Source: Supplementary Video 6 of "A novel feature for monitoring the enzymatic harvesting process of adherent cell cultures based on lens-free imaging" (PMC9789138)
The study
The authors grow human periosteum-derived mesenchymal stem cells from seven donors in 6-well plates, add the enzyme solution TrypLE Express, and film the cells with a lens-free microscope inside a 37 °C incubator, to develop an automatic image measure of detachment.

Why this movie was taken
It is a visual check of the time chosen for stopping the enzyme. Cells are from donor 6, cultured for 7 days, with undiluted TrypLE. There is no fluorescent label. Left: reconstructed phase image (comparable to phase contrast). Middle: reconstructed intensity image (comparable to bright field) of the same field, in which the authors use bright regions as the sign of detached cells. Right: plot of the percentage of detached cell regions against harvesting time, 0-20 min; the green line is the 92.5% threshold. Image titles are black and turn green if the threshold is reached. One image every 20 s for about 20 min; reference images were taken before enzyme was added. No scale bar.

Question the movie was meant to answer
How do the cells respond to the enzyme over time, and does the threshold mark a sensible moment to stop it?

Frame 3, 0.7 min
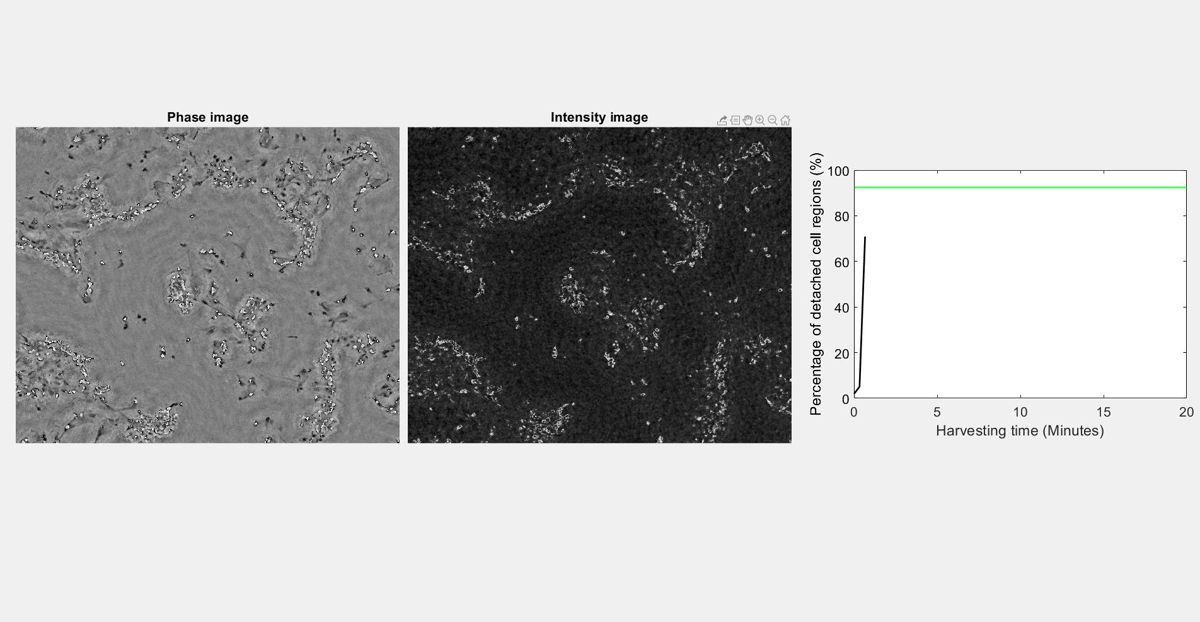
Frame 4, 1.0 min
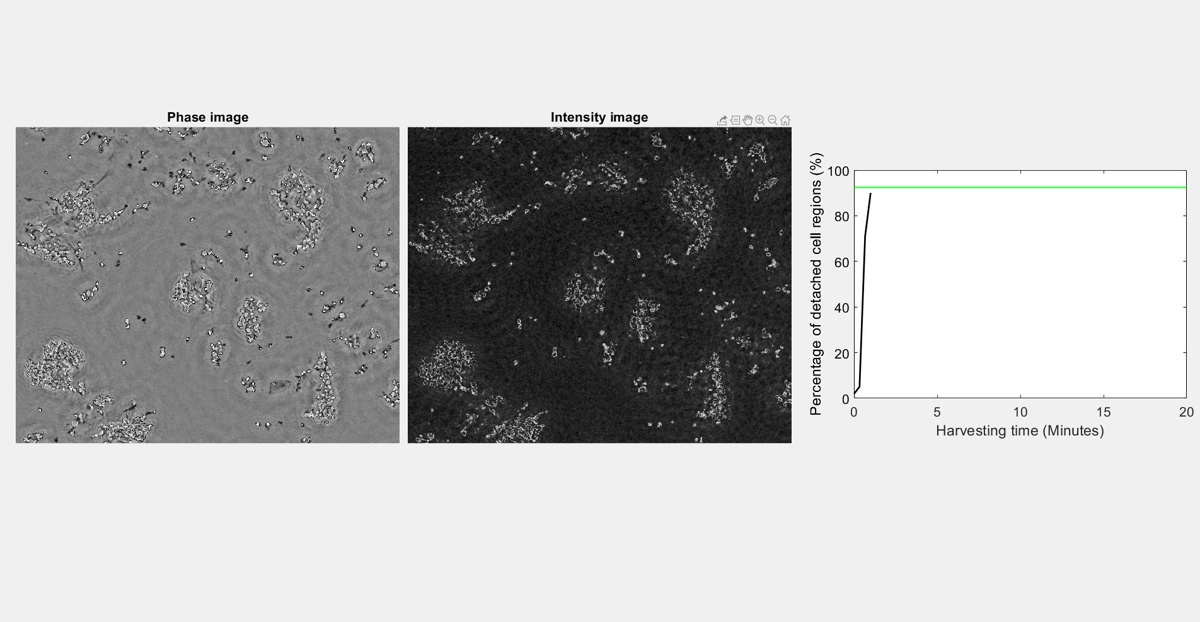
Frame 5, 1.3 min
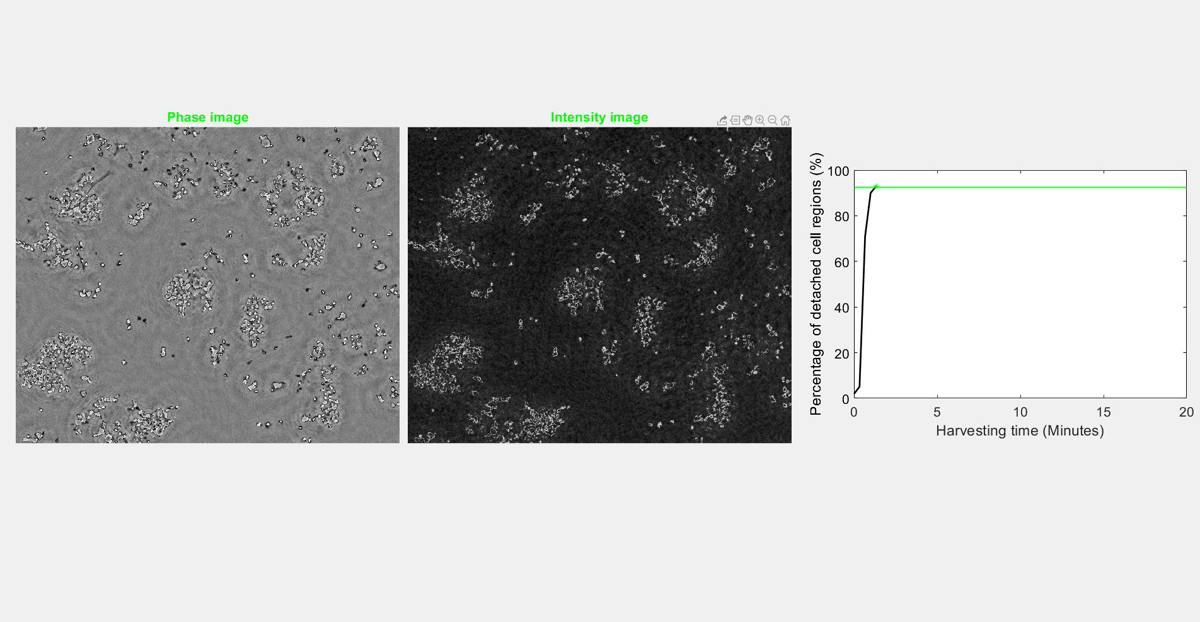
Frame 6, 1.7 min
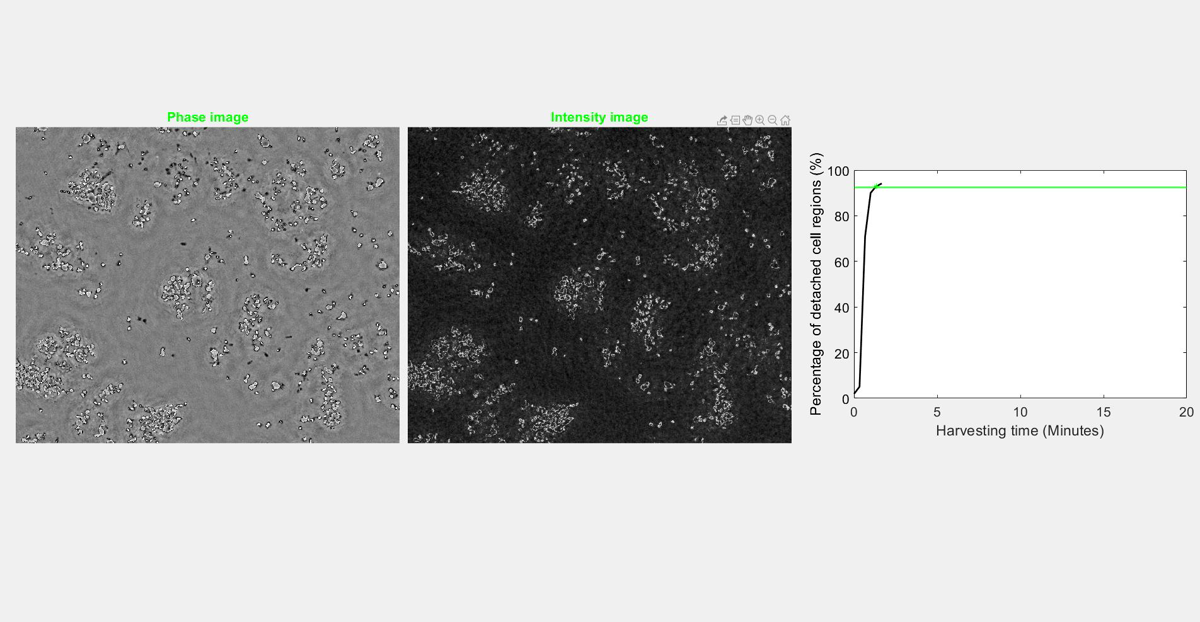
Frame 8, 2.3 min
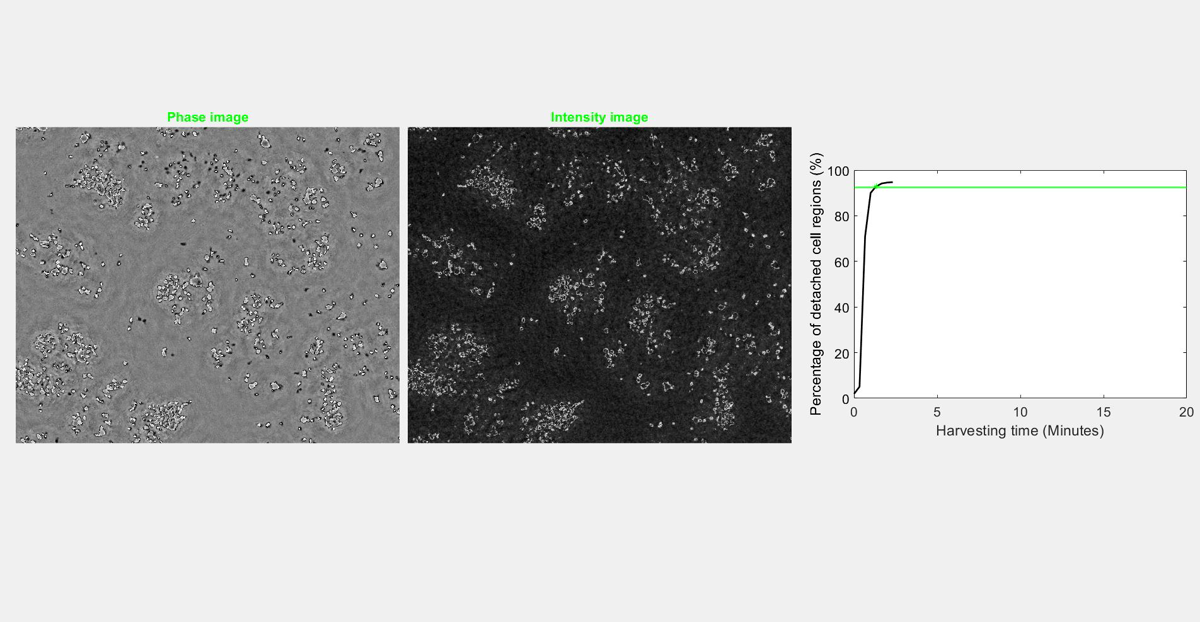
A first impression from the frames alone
Some retracted clusters re-expand in about a minute, apparently too fast for diffusion. Seen: between 1.0 and 2.3 min the dense upper-right cluster opens into a loose scatter over a clearly larger area, with no common direction, and then nearly stops. Established: rounded cells are dense and diffuse less than about a cell diameter in such a time. Inference: something stored drove the spreading. Cells heaped in several layers by retraction may have slumped into one layer once their links failed, or stretched matrix and tethers may have recoiled. Neither is described in the background.

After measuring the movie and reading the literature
Retracted cell clumps spread back out within minutes
In one recording of human stem cells treated with a detaching enzyme, the cell layer shrank into dense clumps, and all six clumps whose motion was tracked then spread outward (about 25 micrometres on average in the best-measured one) before stopping within about four minutes; why they spread is not known.

The cause of this movement is untested: no cluster height, free-floating tracer or fluid-density change is available, and it comes from one culture. The movement itself is real.

When TrypLE meets this seven-day layer from donor 6, it tears and pulls into dense clumps by 1.0 min. The first reader noticed that some then open again. In the upper-right cluster the footprint falls from 3799 to 2688 px and returns to 3441 px by 2.3 min and 3763 px by 3.7 min with cell-signal area unchanged. Its patches move away from its own centre, about 14 µm in one 20 s step, and the rate of areal growth then drops 0.174, 0.074, 0.038, 0.026 to nearly nothing. In 6 of 6 tracked clusters the field diverges between 1.7 and 2.3 min; 17 of 18 box-intervals from 1.3 min are positive, against 30 of 30 at or below 0.006 in five other movies, which check the method but are not donor 6. The three places named by the reader are unequal: the upper-right cluster is clear, the crescent and upper-left patch weaker. Packing loosened in 6 of 9 boxes, not all, and in 6 of 9 the visible cell area also grew, so footprint alone overstates expansion.

Diffusion and drift are too small. Isolated neighbours show no outward motion (10-11 cells per step), which speaks against currents, although they may be stuck down. By 2.3 min footprints match the pre-retraction pattern less than a plainly enlarged clump in 5 of 5 regions, so return to old positions is not supported; lower-left and centre briefly lean the other way. I favour slumping of heaped cells as links are cut (50%) over relaxation of stress inside the clump (30%). Against slumping, visible area did not rise in the clearest cluster, and the brightness proxy for height split 2 of 4.

The paper reports clumping and abrupt detachment in donor 6, and its Fig 4 shows the lower-left cluster of this recording before and after, without comment. Fig S2c shows circularity recovering over minutes in this condition. Stills of diluted-enzyme clumps remain compact, a hint only. Figs 2, 3, 6, S1, S3 and S4 were not opened. The nearest other paper opened, PMC10165398, treats single-cell rounding; seven searches found no measured re-expansion.

Clump break-up in trypsin is routine knowledge; the new part is a measured time course in one culture. Refocusing the raw holograms at several heights would decide the cause.

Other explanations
(1) Relaxation of stress in the clump's matrix or tethers, about 30%. For: decaying outward motion; constant visible area in UR; the crescent parts abruptly from UR at f4-5. Against: no return to old positions: overlap with the f3 footprint at f8 is below a uniformly dilated f4 null in 5 of 5 regions (UR+crescent 0.460 vs 0.685; lower-left 0.660 vs 0.679; upper-left 0.396 vs 0.599; C1 0.480 vs 0.552; C2 0.599 vs 0.700). Not all one way: lower-left overlap does rise from 0.515 (f4), and C1 exceeds its null at f5 (0.543 vs 0.502). Memory-free relaxation is not excluded, and both may act.
(2) Fluid motion from pipetting 1 ml or convection, about 10%. Against: isolated cells 4-20 px from clusters move outward by a median 0.08, 0.00, -0.23, 0.03 px per interval (n = 10 of 11, 11 of 12, 11 of 13, 11 of 12), and -0.01 px over f4-8 (8 of 11). Weak because the 5 px match limit drops fast movers, such cells may be stuck down, and farther cells are few (n = 1-6).
(3) Reconstruction/focus artefact, about 5%: a lifted clump could be drawn too small, but texture moves outward coherently.
(4) Mutual pushing, newly visible cells or box traffic, about 5%: contributes to footprint gain outside UR, but does not give the UR displacement field.
Diffusion and image drift are too small.

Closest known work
PMC9789138 (source, opened): nearest of all. Same recording; clumping stated and compact/spread stills shown. Left as new: the measured minute-scale time course and outward displacement field.
PMC10165398 (opened, keyword passages only): nearest other paper opened. Live rounding of HeLa cells during enzymatic detachment, actomyosin-dependent. Same: shape change on loss of adhesion. Differs: single-cell rounding, not outward motion of retracted clusters.
Abstract openings only, not opened: PMC3724772 (hepatic sheets made by forceful contraction of fibroblast monolayers), PMC6883536 (MSC sheets from temperature-responsive plates), PMC11285874 (aggregate spreading by migration).
Seven searches returned no measured re-expansion of enzyme-retracted clusters; that is a limited search. Clumps coming apart in trypsin is routine laboratory knowledge.

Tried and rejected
Image drift: too small. Repeated frames: none in 8 pairs tested. Cell swelling: not in UR (area flat); not excluded by area in the 6 boxes where cell area rose. Return to f3 positions: not supported by f8 in 5 of 5 regions. Outward flow: not seen in isolated neighbours, with weak tracers. Dark/bright height proxy: bright count split 2 of 4, so it decides nothing. Radius measure: median moves, 90th percentile hardly does. Outside f5-8 the control movies have positive values: Video 4 lower-left box f4-5 0.067 (27 windows) and f20-21 0.020, and Video 2 upper-right f20-21 0.231 (23 windows against 341-369 in its other intervals, probably a blank frame; not verified). Video 7 converges slightly (to -0.047). Height and dilution dependence could not be tested.

